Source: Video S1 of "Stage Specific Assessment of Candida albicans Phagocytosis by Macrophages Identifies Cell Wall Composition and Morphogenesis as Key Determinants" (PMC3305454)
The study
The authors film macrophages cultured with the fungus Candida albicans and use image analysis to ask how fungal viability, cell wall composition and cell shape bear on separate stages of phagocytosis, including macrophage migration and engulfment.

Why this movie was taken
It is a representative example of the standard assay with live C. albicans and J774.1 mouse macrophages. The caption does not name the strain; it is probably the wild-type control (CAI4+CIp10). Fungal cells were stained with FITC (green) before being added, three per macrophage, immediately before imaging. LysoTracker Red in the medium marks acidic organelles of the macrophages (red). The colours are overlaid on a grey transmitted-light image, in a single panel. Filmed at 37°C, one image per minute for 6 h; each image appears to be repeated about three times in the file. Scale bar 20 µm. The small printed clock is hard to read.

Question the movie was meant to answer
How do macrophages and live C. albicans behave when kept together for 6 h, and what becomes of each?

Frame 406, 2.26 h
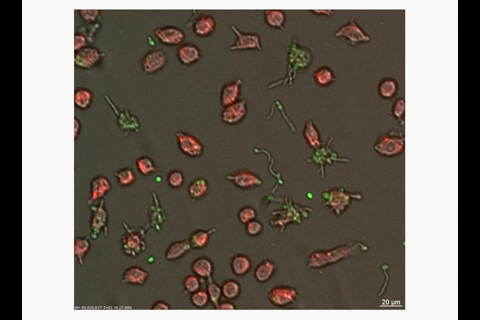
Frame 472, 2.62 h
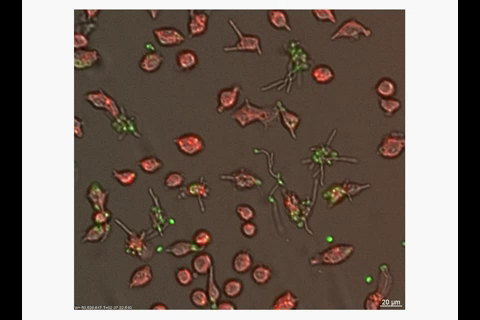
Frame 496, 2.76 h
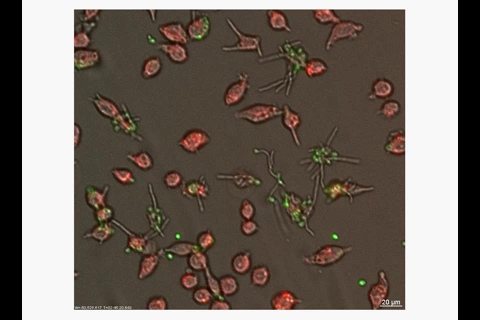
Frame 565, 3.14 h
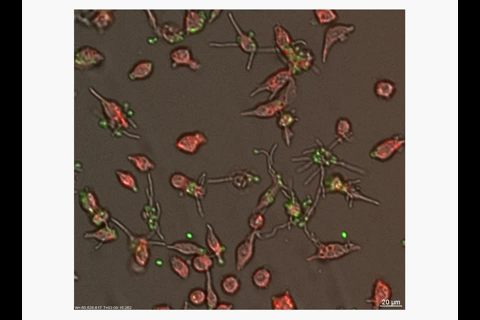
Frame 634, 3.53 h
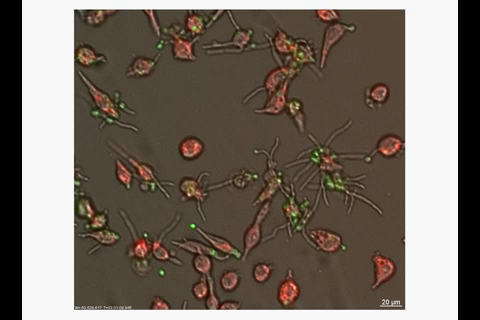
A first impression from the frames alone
A straight filament seems to pass from one macrophage through or across another, which stays intact for hours. Seen: a straight, evenly wide process or filament joins the spindle-shaped cell to its round neighbour by 2.23 h, with FITC near the spindle cell around 2.74 h. From about 3.5 h a line also leaves the opposite side of the round cell, which keeps its outline and some LysoTracker signal beyond 4.9 h. Inference: a hypha may have grown from one host through, or in a membrane sleeve through, a neighbour without quickly lysing it. That would be cell-to-cell spread with tolerated penetration. A macrophage bridge, or a filament lying above or below the cell, is also possible. The notes do not explain this structure.

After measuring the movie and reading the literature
One fungal filament threaded through a neighbouring macrophage
In one case in one movie, a Candida filament growing out of one immune cell meets a neighbouring immune cell and a filament comes out on its far side about an hour later, while the neighbour keeps its outline for hours; the same laboratory described this kind of event in a short paper the same year.

This is one event in one movie, with no depth information; whether the filament lies inside the second macrophage, over it or under it is untested, and so is the mechanism.

What is seen is clear. A macrophage near the bottom of the field meets a stained yeast at about 0.27 h and keeps green stain at its lower pole. From 1.6 h a thin straight process grows from its upper pole, from about 6 to 14 µm by 2.2 h, and meets the round neighbour at 2.2-2.3 h. For the next hour the path is hard to follow, because another macrophage's yeast and hypha touch the same edge. At about 3.4 h a line appears at the far side and lengthens outward to about 12 µm by 3.65 h, crossing a third macrophage above or below. It then shows no steady growth. Delay and distance imply about 18 µm/h, plausible for one tip.

That the two lines are one rod is inferred. Without a preset angle window, the partner of the lower line lies about 180° away in 4 of 4 intervals, or 3 of 4 with a smoothed cell centre. A line across the cell body is visible at several times, and the cell is drawn out at both exits. The common swing is weaker evidence than it first looked. It occurs in 1 of 4 intervals (detrended r 0.82 at 4.9-5.5 h), correlation is absent or negative in the others, and a control window partly shares it. I put one continuous hypha at 75% and wrapping by the host at 60%. From 3.8 h the lower line forks, with one limb free beside the cell.

The host keeps its outline to 6 h, and its red signal falls to about that of an unpierced neighbour. Quick lysis is excluded; slow damage is not. Active penetration is not shown.

No other movie shows a full crossing (0 of 3); Video S2 shows macrophages sharing or abutting hyphae, and S3 and S4 cannot test it. The source paper mentions frustrated uptake of long hyphae but not this event, nor do Figs 1 and 3-7.

The same laboratory's short 2012 paper describes the kind: a hypha from a yeast in one macrophage is engulfed by a second, becomes exposed without lysis, and is engulfed by a third. Others show macrophages cuffing the middle of hyphae and hyphae tunnelling through epithelial cells. What is left as new is small: one macrophage with filament on both sides, apparently intact, for about 2.6 h.

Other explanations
1. Hypha passing above or below the cell. For: flat projection; it does overlie or underlie a third macrophage. Against: the cell is drawn out at both exits. About 25%; depth untested.
2. Two unrelated filaments on opposite sides. For: other hyphae cross here, the lower line forks, the swing is not specific and co-variation is absent or negative in 3 of 4 intervals. Against: the far line starts at the round cell and grows away from it; opposite placement without a window. About 20%.
3. Macrophage bridge or nanotube. For: host sheath at the base. Against: stiff, even width, forked, growing like free hyphae nearby, from a cell holding a FITC yeast. About 3%.
4. Tracking, drift or compression artefact. The structure is plain in many unique images and drift is small; under 2%. The angle correlations, however, are sensitive to cell-centre error.
5. Host slowly damaged. Outline and red level argue against quick lysis only; no death dye.
Rivals 1 and 2 overlap, so the figures need not add to 100%.

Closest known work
PMC3430864 (opened; Bain et al. 2012, same laboratory, cell line and FITC/LysoTracker assay; its strain is NGY152): a yeast is engulfed by one macrophage with its hypha exposed, a second macrophage engulfs the hypha, its membrane draws back from the growing hypha without lysis, and the exposed tip is later engulfed by a third. Same: a hypha shared by macrophages, tip released without lysis, host viable. Left as new: only the geometry and duration in one cell (filament on both sides of the second cell for about 2.6 h), and here the third macrophage is only seen to be crossed.
PMC5897098 (opened at passages): macrophages cuff the middle of a long hypha and leave the rest outside. Mechanism shown there, not here.
PMC9246882 (opened at passages): hyphae cross successive epithelial cells in membrane tunnels without damage; other cell type, with 3D evidence that is lacking here.
PMC8053999 (abstract only): macrophages fold hyphae; no folding was noted here.

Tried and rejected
A first angle tracker jumped from the entering limb to the free limb at about 4.3 h and gave meaningless correlations. It was replaced by path tracking in angle windows chosen after seeing the kymograph. Because those windows favour a 180° separation, a window-free test was added: it supports opposition in 4 of 4 intervals, or 3 of 4 with a smoothed centre. The idea that centre jitter explains the negative correlations failed: smoothing left them negative. The control angle window partly shares the swing, so the swing is no longer used as main evidence. Automatic scale-bar detection failed and was redone. One script failed part-way and was rerun. Lengths were hand-read, about ±1-2 px. Loss of LysoTracker as a damage sign was dropped.

